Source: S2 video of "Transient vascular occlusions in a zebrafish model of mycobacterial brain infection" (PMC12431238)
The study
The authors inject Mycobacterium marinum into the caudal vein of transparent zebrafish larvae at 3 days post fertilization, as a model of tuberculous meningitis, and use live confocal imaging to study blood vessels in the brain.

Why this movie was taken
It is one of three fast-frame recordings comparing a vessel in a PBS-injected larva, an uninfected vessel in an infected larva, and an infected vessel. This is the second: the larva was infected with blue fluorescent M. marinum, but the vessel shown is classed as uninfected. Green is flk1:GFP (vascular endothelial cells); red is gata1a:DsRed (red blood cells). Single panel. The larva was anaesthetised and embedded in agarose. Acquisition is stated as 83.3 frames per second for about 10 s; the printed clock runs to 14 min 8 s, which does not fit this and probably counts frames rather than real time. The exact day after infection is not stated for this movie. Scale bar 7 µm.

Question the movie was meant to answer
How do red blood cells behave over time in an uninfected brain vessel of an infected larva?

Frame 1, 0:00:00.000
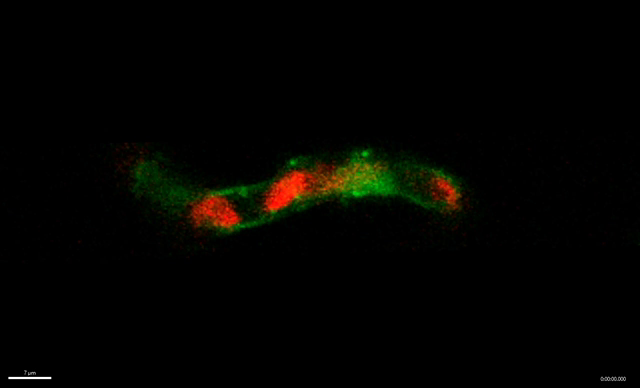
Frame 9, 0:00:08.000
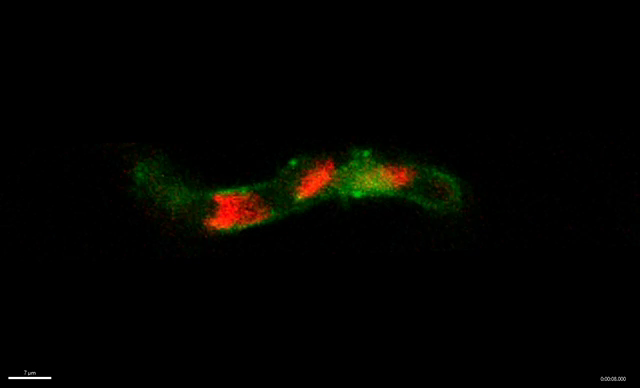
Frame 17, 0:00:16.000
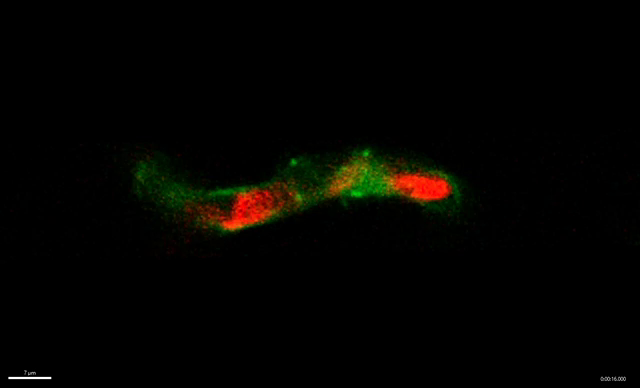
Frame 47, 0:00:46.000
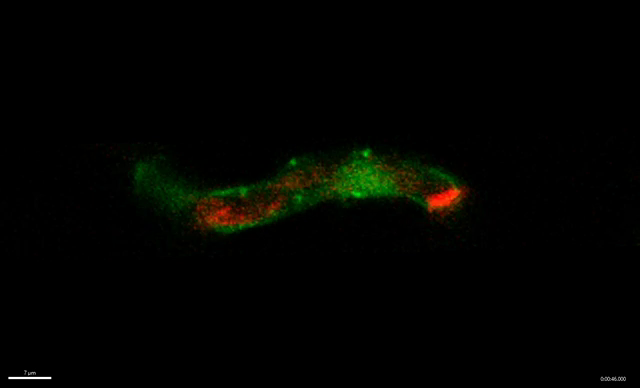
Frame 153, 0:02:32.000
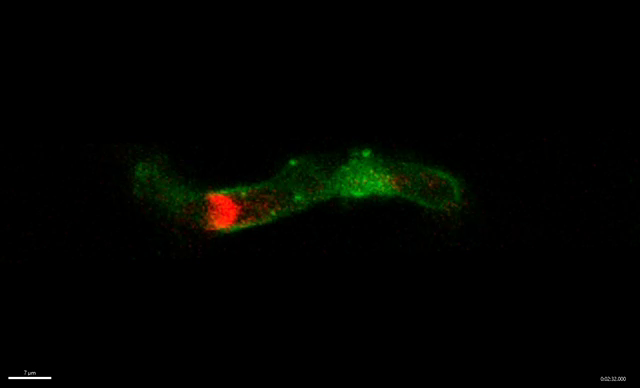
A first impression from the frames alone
The printed clock advances in steps of two, so red cell speed and pulse rate could be wrong by a factor of two. Seen: wherever the printed clock can be read, it is an even second, including at even-numbered frames (frame 122 reads 2:00, frame 146 reads 2:24, frame 340 reads 5:40, frame 752 reads 12:32, frame 800 reads 13:20). The rounding direction also changes along the movie. The file therefore probably holds about half as many distinct images as frames, with repeats whose phase shifts. Inference: if the recording was thinned two-fold, 848 counts at 83.3 per second give about 10.2 s, and the notes' 50 µm/s stands. If each distinct image is one acquisition at 83.3 per second, the movie lasts about 5 s, speeds double to about 100 µm/s, and the weak swells rise from about 2.3 to about 4.6 per second. That is close to the 4.4 per second reported for the PBS companion and would remove much of the apparent slowing. The stated 10 s and the usual larval heart rate of two to three beats per second favour the first reading. Changes in repeat phase could also imitate small changes in speed.

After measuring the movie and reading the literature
Two-step movie clock comes from skipped frames
The clock seems to jump by two because only every second frame of the file was extracted for viewing; the control movie's real-time clock spans about 10 seconds over the same number of frames, so the two-step clock gives no reason to double the cell speed or pulse rate.

The question is whether red cells in this uninfected capillary of an infected larva move at the speed the recording suggests, or twice as fast because its clock advances in twos. First, the limit: even-numbered file frames and acquisition metadata cannot be opened here, so the most direct test, comparing neighbouring file frames, was not possible.

The even clock is real in the pictures shown: its units digit advances by two in 425 of 425 decoded frames. But only odd-numbered frames of the 850-frame file were decoded. Asking for five even frames returned an odd neighbour five times. The preview labels are 36 evenly spaced numbers, 17 of them even; read by eye, all 17 carry the clock of an adjacent odd frame, and all 19 odd labels carry their own. The supposed shifting rounding is this snapping.

I looked for repeated images in three fast-frame movies. None of 424 neighbouring pairs in each was identical, and image noise was nearly uncorrelated between neighbours, at most 0.09 against 0.999 for true repeats in the 15-hour time-lapse. That time-lapse does contain repeats, 182 distinct images among 321, so the test works. In the pairs viewed there, the clock repeats with the image; repeats would not change elapsed time.

The time scale comes from the PBS companion. It has the same 850 frames and a true clock, reaching 10.292 s at frame 849, or 12.14 ms per file frame. Methods state 83.3 frames per second for 10.02 s, a 1-3% disagreement but nowhere near twofold. Applying this to the main movie is inference, since only one of three fast-frame movies carries a true clock. On that basis red cells move at a median 40 µm/s by the printed bar, near the slow end of the infected-larva group. Doubling would still leave it below both group means.

The pulse does not help the finding. The PBS vessel pulses at 4.37 Hz in both halves, although total red signal does not show it. The main movie's 2.26 Hz peak is no stronger than correlated noise (p = 0.35), and its halves disagree. Halving time in the PBS movie would give about 8.7 Hz, far above the 188-190 beats per minute reported at 5-7 dpf.

The finding is a preview artefact. The reader's favoured branch, about 10 s, is supported; the repeats and the factor of two are not. A separate, approximate disagreement between scale bars for one infected vessel suggests caution with absolute distances in these movies.

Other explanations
(1) The S2 file holds repeats at even frames, with every second time point dropped or held. Direct test not possible. For: S4 contains repeats (182 distinct of 321). Against: in S4 the clock repeats with the image and the phase shifts, whereas S2's kept frames advance by exactly 2 in 425 of 425 and 0 of 424 pairs repeat. Time per clock count, and so speed, would not change. About 4%. (2) Each distinct image is one acquisition at 83.3 fps and S2 lasts about 5 s. Against: S1 spans 10.29 s over the same frame count; Methods say 10.02 s. Applied to S1 as well, it would put the pulse near 8.7 Hz, against about 188-190 beats per minute (3.1 Hz) in controls at 5-7 dpf. Note that S1's own 4.37 Hz (262 per minute) is already higher than that control rate. About 3%; not excluded for S2 alone. (3) Shifting repeats imitate small speed changes. Against: no repeats among kept frames, equal odd and even steps. About 1%. (4) A different interval or sequential channels in S2 only: not testable. About 3%.

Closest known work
Nearest: PMC12431238 (opened; source): same recordings, stated frame rate and duration; no discussion of the clock. PMC9178357 (opened, passages): shows that frame rate changes measured cilia beat frequency; the same general concern about sampling, but real down-sampling in mouse cilia, not a preview artefact. PMC11413934 (opened, passages): control heart rate 188-190 per minute at 5-7 dpf; used only as a bound. PMC6610068 (not opened; abstract only): scan speed biases red-cell velocity in line scans; a different timing error. Nothing is left as new biology.

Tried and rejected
Duplicates by frame difference and by noise correlation in S2, S1, S3 (0 of 424 pairs each), with S4 as the positive case. Even frames requested (snapped to odd). Original .mov on disk (absent). Odd/even step asymmetry (none). S2 swell against AR(1) noise (not significant), so it cannot choose between time scales. My first S2 speed (58 µm/s) assumed a 30 px bar; the measured bar is 43 px, giving 40 µm/s. S1's bar label is not legible enough to fix its speed (about 400 or 600 µm/s), so I make no absolute S1/S2 speed ratio. Total red signal did not show the S1 pulse.

